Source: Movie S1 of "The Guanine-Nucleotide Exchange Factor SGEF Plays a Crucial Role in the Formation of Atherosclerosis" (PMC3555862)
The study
The authors made mice lacking SGEF, a protein that can switch on the small GTPase RhoG, and studied atherosclerosis in them and how their artery-lining (endothelial) cells respond when the surface receptor ICAM-1, which leukocytes bind, is clustered.

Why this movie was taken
It shows the normal (wild-type, SGEF+/+) case; a companion movie shows SGEF-/- cells. Primary mouse aortic endothelial cells (MAECs) were treated with TNF-α and overlaid with polystyrene beads (5 µm for these experiments) coated with anti-ICAM-1 antibody, which cluster ICAM-1. The cells express, from an adenovirus, a YFP-tagged fragment of ELMO, a protein that binds active RhoG; its local brightness is used as a read-out of RhoG activity. Single panel, greyscale, ELMO-YFP fluorescence; brighter means more ELMO-YFP. The arrow marks the location of an attaching bead. Time-lapse imaging; the frame interval is not stated and no clock or scale bar is visible in the frames checked.

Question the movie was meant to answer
Does the distribution of ELMO-YFP in wild-type endothelial cells change when anti-ICAM-1 beads attach, and if so where and when?

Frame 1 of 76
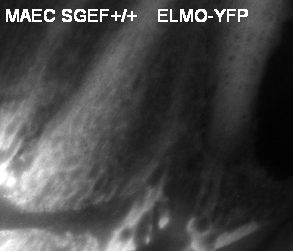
These TNF-α-treated aortic endothelial cells model inflamed artery lining, which is known to raise its surface ICAM-1 so that leukocytes can grip it. When a leukocyte, or here an antibody-coated bead, clusters ICAM-1, the receptor's tail is thought to recruit SGEF, which loads RhoG with GTP. Work in other endothelial cells links active RhoG to actin-rich membrane "cups" that rise around the attached leukocyte and aid its passage across the endothelium. The ELMO fragment binds active RhoG, so local RhoG activation should draw the probe out of the cytoplasm to the bead. These cells have SGEF, so the experiment asks whether and when that happens.

For now the cells look unstimulated: ELMO-YFP spreads diffusely through long, roughly parallel cell bodies, with faint streaks along their axis, and I see no clear bead-sized ring on the broad central cell. Its brighter region probably reflects thicker cytoplasm as much as RhoG activity, since this probe also fluoresces when unbound. Differences between neighbours probably reflect unequal adenoviral expression. Bright patches and a dark, rounded gap among the neighbouring processes are ambiguous; without a bead image or arrow, I would not call them cups. The useful baseline is each cell's own distribution before a marked bead attaches.

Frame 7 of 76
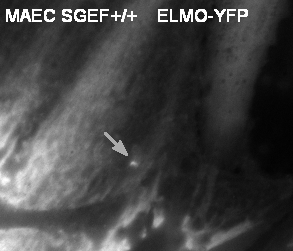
The central endothelial cell has probably just been contacted by an anti-ICAM-1 bead. A small, bright crescent of ELMO-YFP appears on its dim flank in frame 6, where frames 1 to 5 showed only diffuse probe, and it is still there in frame 7. The arrow marks this as the attaching bead. If the crescent is recruited probe, the bead's antibodies have clustered ICAM-1 and RhoG is being loaded with GTP beneath it, capturing ELMO from the nearby cytoplasm. The signal is a short arc and not a closed ring, which would fit a first, partial contact, before any membrane cup could surround the bead.

I would hold that reading loosely, because a bead can also focus or emit light the moment it lands. Growth of the arc into a ring would favour recruitment. Elsewhere the cells keep their baseline probe pattern, so any response is local so far.

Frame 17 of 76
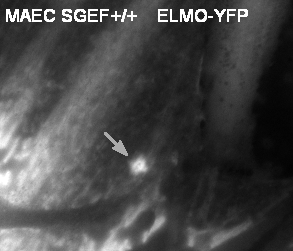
The endothelial cell is now concentrating ELMO-YFP strongly around the attached bead, which supports local RhoG activation. The small crescent barely changes through frame 10. In frame 12, a shift in focus reveals a bead-like ring beside it. By frames 14 and 15 the probe forms an open C with prongs reaching outward, and by frame 17 a broad, lobed patch with a slightly dimmer centre.

That sequence looks like membrane folding around the bead. Probably, as more ICAM-1 is clustered, SGEF loads more RhoG, and downstream Rac and actin push up ruffles that form a cup. The growth weakens my earlier worry about a bead artefact: other beads give only faint rings, and the patch stays large once focus returns. Piled-up ruffles could still brighten unbound probe through thickness alone.

The response remains mostly local, though a thin bright line along the border with a neighbour suggests some edge ruffling too.

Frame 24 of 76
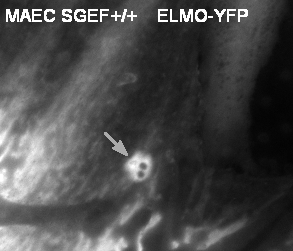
The endothelial cell has extended and closed its response around the bead, consistent with continued RhoG activation there. The compact patch of ELMO-YFP sends out a curling arm in frame 18, which largely encircles a dark pocket by frame 19. By frame 20 the patch is a broad, rounded structure with two sharp, probe-poor holes, and it then changes little through frame 24, so rapid remodelling gives way to a steadier state.

Folding membrane would explain this, with ruffles curling over and meeting. The holes are probably two beads lying side by side, because their centres sit about one bead diameter apart, judged against the bead ring seen in frame 12. Trapped fluid is not excluded, since SGEF is reported to stimulate macropinocytosis in other cells. The sustained brightness favours retained probe, though stacked membrane and cytoplasm may still contribute.

A faint loop also emerges further along the cell by frames 23 and 24, perhaps an early response to another bead or a spontaneous ruffle.

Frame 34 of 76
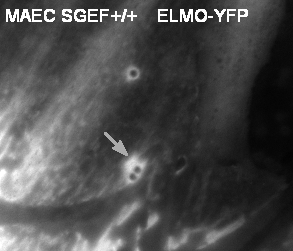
The endothelial cell is mounting the same response at a second site, so local RhoG activation appears repeatable. The faint loop I left open in frame 24 is a closed, bright ELMO-YFP ring with a side tail in frame 25. The ring thickens while losing its tail, and only narrows into a tighter collar by frames 33 and 34. Probably ruffles close into a cup quickly, then excess membrane withdraws, with some RhoG perhaps switching off.

At the arrowed site, strong ELMO-YFP persists around both holes. They stay round and one bead diameter apart as they shift slightly together, and a refocus in frame 31 shows bead rings of matching size. Solid beads held in membrane now look likelier than fluid vacuoles, though full engulfment can't be judged.

From frame 27 a thin bright rim edges a dark oval nearby. The oval was already a dim spot before the rim formed, is elongated, and shows no bead ring in frame 31, so it is probably a gap or fold with a ruffling lip and not a third bead response. Most beads seen in frame 31 lack probe accumulation, perhaps because they lie above the cell or have not clustered enough ICAM-1.

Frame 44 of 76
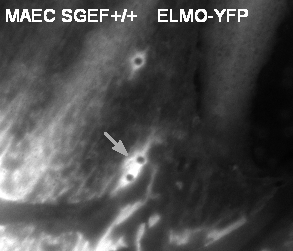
The endothelial cell keeps ELMO-YFP concentrated at both main sites, consistent with lasting RhoG activity, while the held objects begin to move. At the arrowed site, the two holes stay almost touching through about frame 42, then separate abruptly to more than two bead diameters by frame 44, mostly because one shifts along the cell's long axis. The probe-rich patch stretches with them into a bright, pointed spindle. Because each hole keeps its shape and size, this further favours two solid beads over fluid vacuoles.

The second collar drifts by about one and a half bead diameters in the same direction by frame 43, and grows tapered tails from about frame 40. Probably clustered ICAM-1 couples the beads to actin, which carries them along axially aligned fibres, though whole-cell traction could contribute. In other TNF-α-treated endothelial cells, ICAM-1 clustering recruits actin, filamin and myosin II (PMC2893160), so the machinery is plausible. The spindle's extra brightness may mean more active RhoG or simply gathered cytoplasm.

The bright lip of the nearby dark oval breaks up around frame 40, returns in 42 and 43 and shrinks to a spot by 44, while the oval itself remains. Such a fluctuating lip suits ruffling at a gap or fold better than a bead cup.

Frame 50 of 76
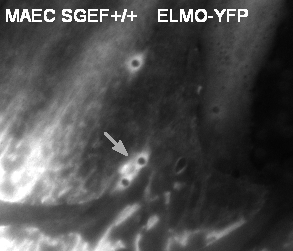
The endothelial cell is now relaxing its response at the arrowed site without releasing the beads. The ELMO-YFP spindle peaks around frame 45, then shortens and loses roughly half its excess signal by frames 47 and 48, leaving a lobed, hollow-looking patch between the holes and collars around them. The cell's thick, probe-rich region stays bright, so bleaching is an unlikely cause. Probably gathered ruffles spread back into the cell or some RhoG switches off; intensity alone cannot separate these.

The two holes keep parting, to about three bead diameters by frame 50, but now mainly because the partner nearer the cell's edge moves off in the opposite direction, while the first mover shifts only slightly. The partner blurs out in frame 47 and returns in 48, perhaps through a change in height. The second collar stalls and its tails shorten. Opposed, independent movements argue against whole-cell drift and fit separate actin linkages.

A bead-sized hole appears in the dim neighbouring cell at frame 45, with only a faint halo so far. The rim of the dark oval brightens again by frame 50. The thin, pointed edge of another adjoining cell withdraws by nearly two bead diameters, perhaps through contraction.

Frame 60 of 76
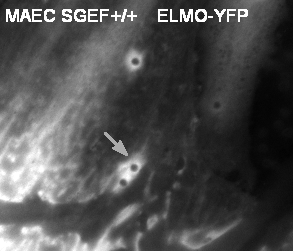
The endothelial cell pulls its two arrowed beads back together, so their movement along the cell axis is reversible. The bead that had moved first reverses quickly between frames 50 and 52, then approaches its nearly stationary partner more slowly until about frame 58, cutting the spacing from three bead diameters to two. The second collar stays within about half a bead diameter, making whole-cell drift an unlikely cause. Probably actomyosin contraction or tension in the shared membrane draws the pair in.

ELMO-YFP fills the hollow patch between them by about frame 55 and remains bright, consistent with continuing RhoG activity, though compacted membrane and cytoplasm would also brighten it. The second collar becomes rounder and stays bright.

The neighbour's bead creeps along its axis with little probe around it, so contact alone may not be enough, or low expression hides recruitment. Away from the beads, a notch deepens in the brighter cell's end from frame 52, its lip bright by frame 60, suggesting local retraction and folding. Another adjoining cell's thin edge keeps withdrawing, blunting its point, as dark gaps open along its border with the dim neighbour, probably as contraction parts the cells. The dark oval's rim fluctuates, and the oval narrows.

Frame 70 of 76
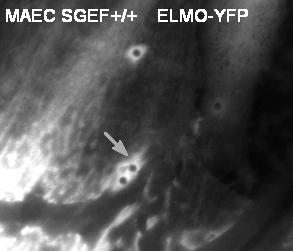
The endothelial cell holds both main responses, consistent with continued RhoG activity, while the second bead starts moving again. After staying almost still through frame 63, it advances about one bead diameter along the cell axis by frame 70. Its ELMO-YFP collar turns from a rounded halo into a tighter, angular ring with pointed corners, as if the membrane were under tension. The arrowed pair barely moves, ending slightly closer together inside a still-bright patch that loosens a little, so each bead is probably pulled by its own local actin linkage.

The notched cell edge now cycles: its bright lip advances and fills much of the gap by frames 62 to 65, retreats sharply by frame 67 to leave a deep notch, then sends a thin strand across it by frame 70. The cell end beside it brightens, perhaps because contraction thickens it, so this need not report RhoG. The neighbour's bead still gathers only a faint halo. The dark oval narrows to a slit and loses most of its bright rim, but does not close. The dark gaps between the dim neighbour and the adjoining cell grow, crossed by thin probe-containing strands, suggesting that these two cells are partly separating.

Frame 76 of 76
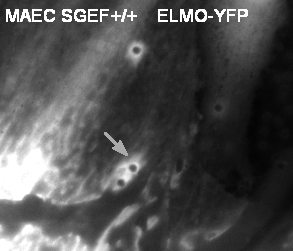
The endothelial cell ends the movie with ELMO-YFP still concentrated around all three held beads, consistent with RhoG activity that is sustained, or repeatedly renewed, long after contact. At the arrowed site one bead stays put while its partner nearer the cell's edge backs away slightly, widening the gap inside a still-bright patch. The second bead creeps on along the cell axis, and its angular collar rounds up with a short tail trailing behind, as if membrane were being dragged along by actin-based pulling.

The notched cell edge advances again: a bright lip sweeps across the gap in frame 71 and encloses a dim pocket by 72 to 73, which gradually fills as the edge draws back slightly. This looks like ruffling, with no bead evident there. The dark gaps along the dim neighbour's border stay open, so that contact has not resealed.

So wild-type cells do redistribute the probe, locally and from about frame 6. The neighbour's bead still has only a faint halo, and another bead-sized hole with a faint halo appears in a further neighbour from frame 71. Without a volume marker, folded membrane remains a partial explanation, and SGEF's role rests on the SGEF-/- comparison.

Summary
TNF-α-treated endothelial cells display ICAM-1. In the proposed pathway, clustering it recruits SGEF, which loads RhoG with GTP, and active RhoG then captures ELMO and drives actin-rich membrane around the attached particle. Times are frame numbers, because the interval is unknown.

In frames 1 to 5 the central cell keeps ELMO-YFP diffuse. A small crescent appears at the arrowed site in frame 6, becomes an open C by frames 14 to 15 and a compact patch by 17, then surrounds two round, probe-poor holes by 20, most likely beads, as they lie one bead diameter apart. The same cell closes a collar at a second site by frame 25. The arrowed beads separate from frames 42 to 44, when the probe forms a bright spindle that soon relaxes; they reach about three bead diameters apart by 50 and are drawn back to two by 58. Both main accumulations persist to frame 76, consistent with sustained or renewed RhoG activity. A neighbouring cell's bead, visible from frame 45, gathers only a faint halo. A dark oval with a bright lip from frame 27 is probably a gap or fold, not a bead response.

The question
Yes: wild-type cells redistribute ELMO-YFP, locally, where beads attach. At the arrow it begins in frame 6, is strong by 17, surrounds the holes by 20 and lasts to 76; the second site follows from frames 23 to 25. The response is not universal, since the neighbour's bead and most beads seen in frame 31 show little probe.

The movie clearly answers where and in what order the probe redistributes, but only partly when, because bead contact is not independently imaged and real time is missing. It supports RhoG activation without proving it, since folded membrane could also brighten unbound probe. In the companion SGEF-/- movie the arrowed bead keeps only a thin, faint ring and no comparable patch or collar forms, which fits a need for SGEF. That is one movie per genotype, with differing expression and focus, so it is suggestive only.

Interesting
1. The endothelial cell appears to move its beads independently: the arrowed pair splits in opposite directions and draws together again (frames 42 to 58), while the second bead advances until about 43, pauses, then advances again (63 to 76). Clustered ICAM-1 may be coupled to actomyosin; in other endothelial cells it recruits actin, filamin and myosin II (PMC2893160). I am confident of the movement, moderately of the cause. Image F-actin while tracking beads, with and without myosin II inhibition.

2. Responses differ in strength: two accumulations are strong and persist, while the neighbour's bead has only a halo. There may be a threshold of ICAM-1 clustering, or merely differences in expression or bead height. Confidence is low to moderate. Vary antibody density on labelled beads, measure surface ICAM-1, and compare ELMO-YFP with a co-expressed volume marker.

3. Cell edges remodel without evident beads: the brighter cell's notched edge advances, retreats and refills (frames 52 to 76), and another adjoining cell's thin edge withdraws from about frame 44 as gaps open along its border with the dim neighbour. This could be Rac- or RhoG-driven ruffling and contraction of inflamed endothelium. I am confident of the movements, not their cause. Use ratiometric RhoG and Rac sensors and a junction marker, with bead-free and SGEF-/- controls.

